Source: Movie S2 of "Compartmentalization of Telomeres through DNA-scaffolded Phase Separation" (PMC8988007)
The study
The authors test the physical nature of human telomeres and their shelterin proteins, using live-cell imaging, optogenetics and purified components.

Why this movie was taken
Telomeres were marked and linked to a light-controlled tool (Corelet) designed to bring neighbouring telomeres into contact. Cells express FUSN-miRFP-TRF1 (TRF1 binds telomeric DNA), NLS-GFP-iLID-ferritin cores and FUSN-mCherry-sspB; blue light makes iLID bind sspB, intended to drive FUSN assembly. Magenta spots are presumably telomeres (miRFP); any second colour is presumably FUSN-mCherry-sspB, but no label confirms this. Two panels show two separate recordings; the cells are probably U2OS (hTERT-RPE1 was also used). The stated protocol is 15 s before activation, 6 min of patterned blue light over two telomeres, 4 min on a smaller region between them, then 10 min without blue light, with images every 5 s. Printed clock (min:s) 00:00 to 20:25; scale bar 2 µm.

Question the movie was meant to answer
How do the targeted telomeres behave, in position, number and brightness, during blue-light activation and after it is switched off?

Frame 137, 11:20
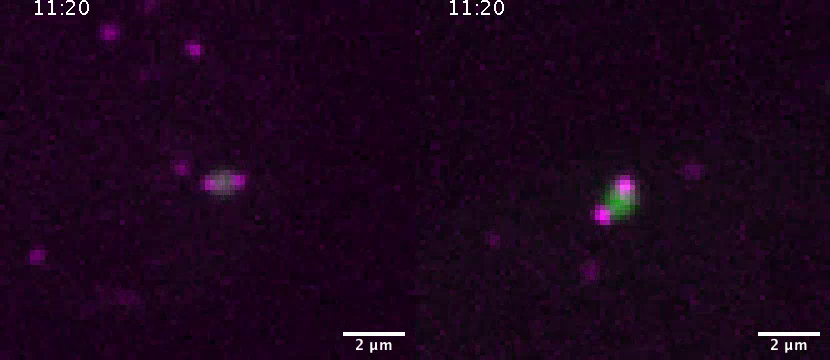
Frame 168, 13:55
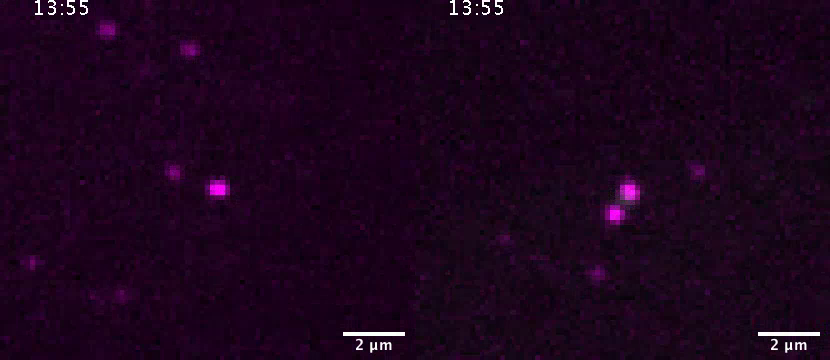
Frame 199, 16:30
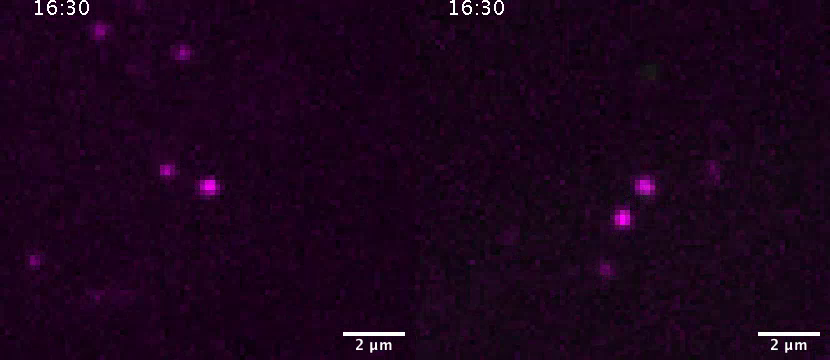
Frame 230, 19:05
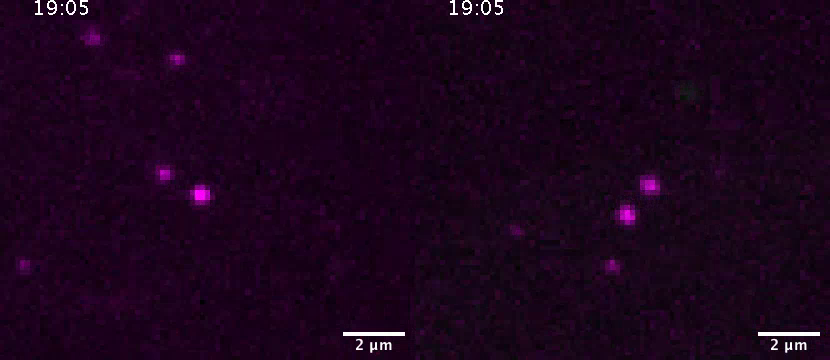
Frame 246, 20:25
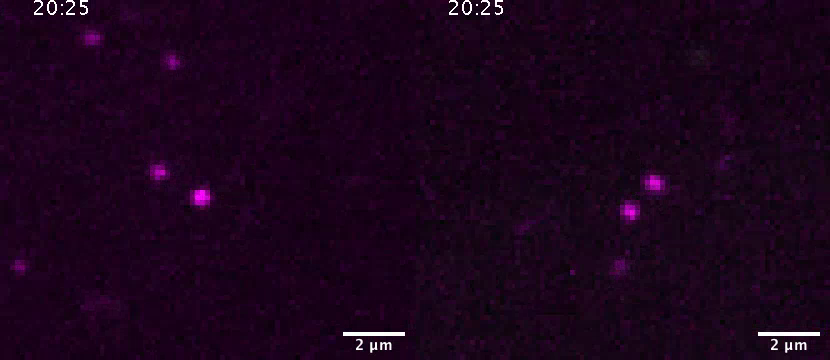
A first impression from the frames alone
Opposite fates after equal treatment: union lasts where TRF1 cores apparently touched, and bridging without contact is reversible. Frames: the left-hand pair becomes one compact focus by 12:10 and stays whole for over eight minutes with no visible FUSN, carrying about the summed TRF1 signal of both telomeres. The right-hand pair stays resolved at 0.85 µm and parts again. Inference: there may be a contact threshold with hysteresis, in which TRF1-rich surfaces cohere once they touch and resist chromatin tension without the light-made bridge. Possible sources are liquid coalescence, shelterin crosslinks or FUSN-FUSN attraction on the TRF1 fusion. Two cells cannot establish a threshold.

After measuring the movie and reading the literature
Joined telomeres stay joined; untouched pair parts
When a light-made protein droplet shrank, two chromosome ends that it drew together in one cell stayed as one spot for at least eight minutes, while a pair in a second cell stopped about 0.85 µm apart and moved apart again, both of which the authors themselves describe for this movie.

The causal test is missing: no movie here holds enough pairs to score spacing against fate, so a contact threshold cannot be judged. What can be checked is the contrast, which is real, involves one pair in each of two cells, and is described by the authors.

In the left cell the targeted telomeres start about 1.7 µm apart. As the FUSN droplet dissolves they close from 0.85 µm at frame 135 to 0.25 µm at frame 150, then cannot be told apart. The focus stays whole to the end, over eight minutes after frame 147, with green near its level before light. Its TRF1 signal is 98-104% of the two originals added together. That match is soft: the display clips, and a neighbouring telomere lost over a quarter of its signal. The focus is also slightly wider than single telomeres in that cell were, so two adhering bodies are not excluded.

In the right cell the pair starts only 1.0 µm apart. It stalls at 0.85 µm for under two minutes, then opens to 1.18 µm. A FUSN remnant is still visible and stays near the upper telomere as the gap widens. This agrees with detachment, but green at the lower telomere had sunk almost to baseline 40-60 s earlier, and both telomeres moved outward. When contact was lost, and whether its loss caused the parting, is inferred.

The paper gives the same account. The movie legend describes both outcomes. The text reports joining in 11 of 24 attempts, stable for at least eight minutes, with several failed pairs detaching before contact. Figure 1 shows joining, one spot in depth and additive intensity. FUSN attraction as the glue was tested by the authors: with iLID-TRF1, 10 of 13 pairs joined. Movie S3 shows one such pair staying joined, though its green fades slowly and the focus lengthens late. Figure S1, which shows failed pairs, could be read only as a legend.

So the observation is confirmed and the interpretation partly supported: cohesion after contact is backed by the paper's counts, while threshold and hysteresis are untested, because the only failing pair came just 0.15 µm closer than it began. Adhesion without mixing remains possible; in the test tube, five-component shelterin droplets stick without fully rounding. The finding is in the source paper. What I add is the stall distance and the remnant's position in a single cell, which is a detail and not a discovery.

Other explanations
1. FUSN-FUSN attraction on the FUSN-TRF1 fusion holds the left pair. For: this reporter carries FUSN. Against: joining in 10/13 with iLID-TRF1 and in Movie S3; but S3's green falls only slowly (117 to 40 grey levels, comparator 48 to 35), so FUSN there is not gone at once. About 10% as main cause.
2. Two distinct telomeres adhering side by side without mixing. A spot below about 0.2 µm spacing looks the same, and the small extra width allows it. About 25%; it overlaps with the best explanation, because it concerns what the joined state is. Mere overlap in depth, about 3%: the paper's XZ view shows one spot.
3. A true contact threshold with hysteresis. Not tested: the one failing pair came only about 0.15 µm closer than its start.
4. Different chromatin tension. Starting distance alone gives the wrong order (1.7 µm joined, 1.0 µm parted; one pair each); local stiffness unmeasured.
5. Drift, focus or display artefact. Rejected for spacing, because both telomeres are measured in the same frame; brightness remains affected.

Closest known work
Nearest, opened: PMC8988007 (the source). Same movie, same contrast of outcomes, same contact-then-cohesion reading, with 24 and 13 attempts and an iLID-TRF1 control. What is left as new: only the measured stall at about 0.85 µm and the remnant's position in one right-hand cell.
PMC11368244 (opened, passages only): telomere clustering through SUMO and Rad52 recruited to TRF1 in PML-knockout U2OS; no pull-and-release test found in those passages.
PMC12637483 and PMC12952762 (abstract openings only): OptoLoop, light-controlled chromatin contacts, different loci. Shin et al. 2018, cited by the source for viscoelastic constraint, was searched for, not found and not read.

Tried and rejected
Duplicate frames: none. Spontaneous merging in Movie S1: one spot fades with focus and reappears separately. Re-splitting in Movie S3: late lengthening only partly matched by a comparator, so neither claimed nor dismissed. Brightness above the sum after bleaching correction: dimming uneven, display clipped. A spacing threshold: too few pairs. Which right-hand telomere moves at opening: relative to a third, faint telomere both move outward (0.16 and 0.19 µm), so this does not show recoil of one end. 'The bridge breaks at the moment of opening', as my first draft leaned: narrowed, because green at the lower telomere was near baseline earlier.

